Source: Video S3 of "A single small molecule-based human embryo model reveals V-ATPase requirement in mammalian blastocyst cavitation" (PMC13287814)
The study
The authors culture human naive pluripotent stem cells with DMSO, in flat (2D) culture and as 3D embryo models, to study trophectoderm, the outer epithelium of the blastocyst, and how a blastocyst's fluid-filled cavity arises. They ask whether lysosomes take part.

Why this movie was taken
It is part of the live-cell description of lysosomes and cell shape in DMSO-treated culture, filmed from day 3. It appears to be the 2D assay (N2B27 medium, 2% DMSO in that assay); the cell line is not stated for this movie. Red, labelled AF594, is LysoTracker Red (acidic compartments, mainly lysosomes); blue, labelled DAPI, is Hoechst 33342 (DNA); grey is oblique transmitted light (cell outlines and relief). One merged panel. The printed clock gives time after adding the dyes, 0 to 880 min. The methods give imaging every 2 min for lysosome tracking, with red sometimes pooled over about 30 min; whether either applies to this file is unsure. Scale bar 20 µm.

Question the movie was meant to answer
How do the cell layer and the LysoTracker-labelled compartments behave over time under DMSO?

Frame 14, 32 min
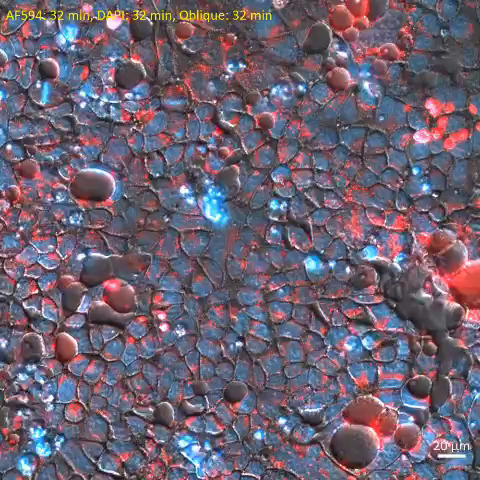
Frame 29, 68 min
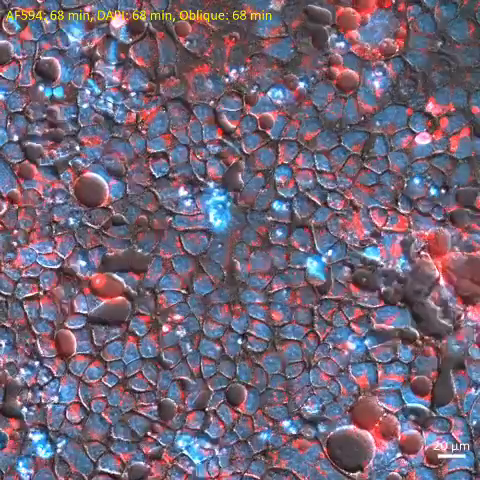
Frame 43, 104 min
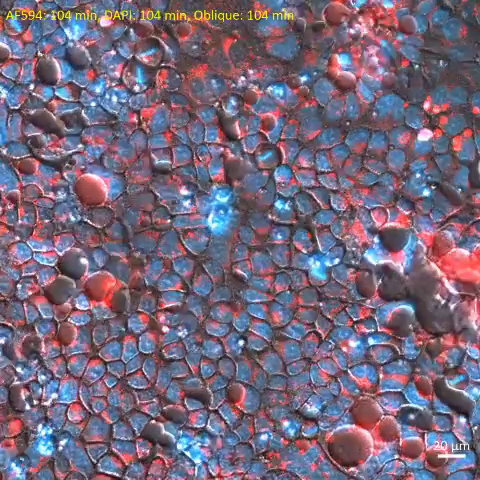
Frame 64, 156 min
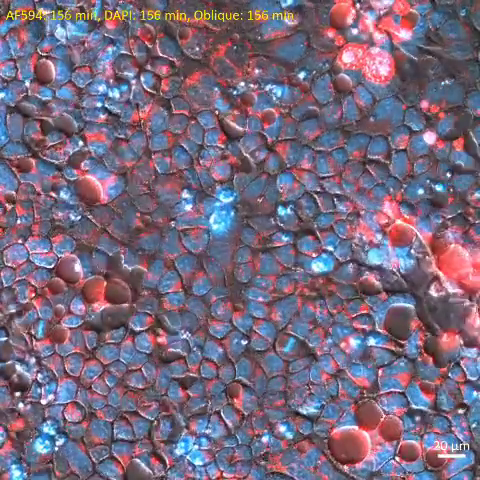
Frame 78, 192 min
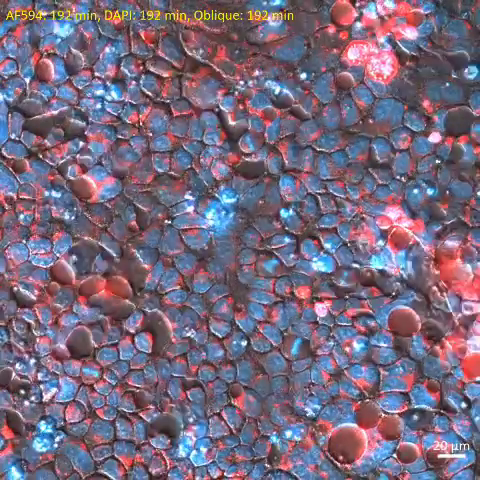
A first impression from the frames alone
A fragment of an unlabelled multicellular space separates, rounds up and then acidifies. Seen: a lobe of the unlabelled irregular space necks at about 92 min, separates by about 100 min, stays unlabelled through 128 min, rounds up by 140 min and is LysoTracker-filled by 156 min. The parent space never gains label. Inference: intercellular fluid may be sealed off or taken into a cell and then matured like a giant macropinosome. That would be cavity fluid becoming an acidic vacuole, the reverse of lysosomes supplying the cavity, and would link the two compartment classes that the notes keep apart. A single plane cannot exclude that lobe and dome were always separate.

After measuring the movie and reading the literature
A pinched-off pocket of cavity fluid turns acidic
In a DMSO-treated human stem-cell layer that is forming blastocyst-like cavities, one lobe of cavity fluid about 20 µm wide was seen to neck off, round up and, about 45 minutes later, fill with a dye that marks acid; two other pockets went from irregular fluid to round and acidic, but whether the fluid ends up inside a cell is untested.

The test that would settle this, a fluid tracer with a membrane reporter in z-stacks, cannot be run on this file. What follows is therefore a sequence seen in one plane.

The observation holds. A broad column of unlabelled fluid rises from a multicellular space, is joined to it at 80-88 min, necks at 92 min and is separate by 100 min. It lies as a polygonal wedge between cells until about 128 min, then becomes round. Red minus green stays at 2-13 to 128 min, half-rises at 144 min and reaches 102 at 156 min. The parent space never gains label and the field mean is flat.

How general is it? Of 176 long tracks, nine turned from unlabelled to labelled, 95 stayed dark and none did the strict reverse. Five of the nine were present at frame 1, where dye loading is possible. I followed seven domes from their appearance. One, the index lobe, shows a clear neck. Three, including it, go from irregular fluid to round to red; one of these forms after 220 min and one after 700 min, too late for dye loading alone. Three have unclear origins, and one plainly swells beside a red compartment without any cavity source. So acidic domes have more than one origin, and pinching-off is shown once.

The nine reddening tracks shrink (median end/start area 0.58) while dark ones do not (0.99); domes red throughout do not shrink either (0.99), so volume loss accompanies the change only. Against the reading: at least eight sizeable dark objects never redden, three red ones slowly fade as the whole red channel fades, and S5, the one other DMSO movie with acid dye, showed no such lobe. S4 has no lumens and S6 no acid dye.

Seen: a lobe separates, then acidifies. Untested: that it enters a cell, and by which mechanism. A sealed extracellular pocket acidified by membrane proton pumps remains a serious rival, as does overlap of two objects.

The source paper reports dextran uptake into large acidic vacuoles and basolateral endocytic cups, and Figs. 5a and S11 support V-ATPase-dependent acid vacuoles, but it proposes exocytosis of vacuoles into microlumens and cites this movie only for lysosome fusion. Giant vacuoles by macropinocytosis-like uptake and inverse-bleb vacuoles are known elsewhere. What is left as new is cavity fluid as a source of an acidic vacuole, with n = 1 clear case.

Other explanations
1. Sealed but extracellular pocket acidified by V-ATPase on the bordering membranes (B1 and a4 also secrete protons in kidney; renal role noted in the discussion). Fits sealing, lag and dark open parent; less natural for polygon-to-sphere. About 0.25-0.3.

2. Lobe and dome always separate and overlapping in the plane. Against: continuous column, neck, point. About 0.2.

3. Intracellular vacuole that swells beside lysosomes and matures, never cavity fluid. Clearly fits (47,74) and may fit the 5 domes present at frame 1; weaker for the index lobe. About 0.15 for the index lobe, likely for some others.

4. Slow dye loading after addition at 0 min. May explain the 5 domes present at frame 1. Not sufficient for (227,249), (69,334) or (362,39), which formed at about 224 min or later and reddened afterwards.

5. Bright red neighbour or blur over the dome. A red cluster sits beside the index lobe at frames 54-57, but red becomes even and persists; (227,249) reddens without such a cluster. About 0.1.

6. Compression, scaling or 30-min pooling. Block smears exist at frames 33-37 and 54-56. Pooling would carry red forward rather than delay it, and red decorrelates only slightly more slowly than grey (lag-1 0.887 v 0.840). About 0.03.

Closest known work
PMC13287814 (source; opened). Nearest. Same: same culture; fluid uptake into large acidic V-ATPase-positive vacuoles. Left as new: a lobe of the multicellular cavity seen to separate and then acidify (n = 1), with two partial parallels.

PMC11542918 (opened; giant unilocular vacuole by a macropinocytosis-like process). Same: inward invaginations pinch off, carry dextran, some LysoTracker-positive by 6 h. Differs: detached, actin-disrupted MCF-10A cells; 0.5-1 µm vesicles that fuse; mature giant vacuoles lack a consistent organelle identity.

PMC9944300 (opened; Schlemm's canal giant vacuoles modelled as inverse blebs). Same: pressure-driven inward fluid lobes, closed-off vacuoles mentioned. Differs: no acidification in the passages read.

PMC6912163 (opened; mouse blastocyst). Opposite direction: vesicles secreted into the intercellular space.

PMC12185762 (search opening only; crowding-driven apical macropinocytosis). Not cavity fluid.

An inverse-bleb study of mouse blastocyst formation is recalled from memory; not returned by two searches, so untested.

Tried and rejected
Display change: field red flat over the window. Repeated frames removed. Strong pooling not seen. Dye loading as sole cause rejected for three late-formed domes but not for the five present at frame 1. Reverse change: none by the strict test, but three slow declines. Shrinkage as a property of acidic domes in general: rejected, 18 always-red tracks do not shrink. A single origin for all acidic domes: rejected by (47,74). S5 repeat: not found. The lag of 61 min for (77,274) is withdrawn because its start is ambiguous. Tracks are fragmentary (3,180, of which 176 long); masks are eroded; thresholds were set by me.

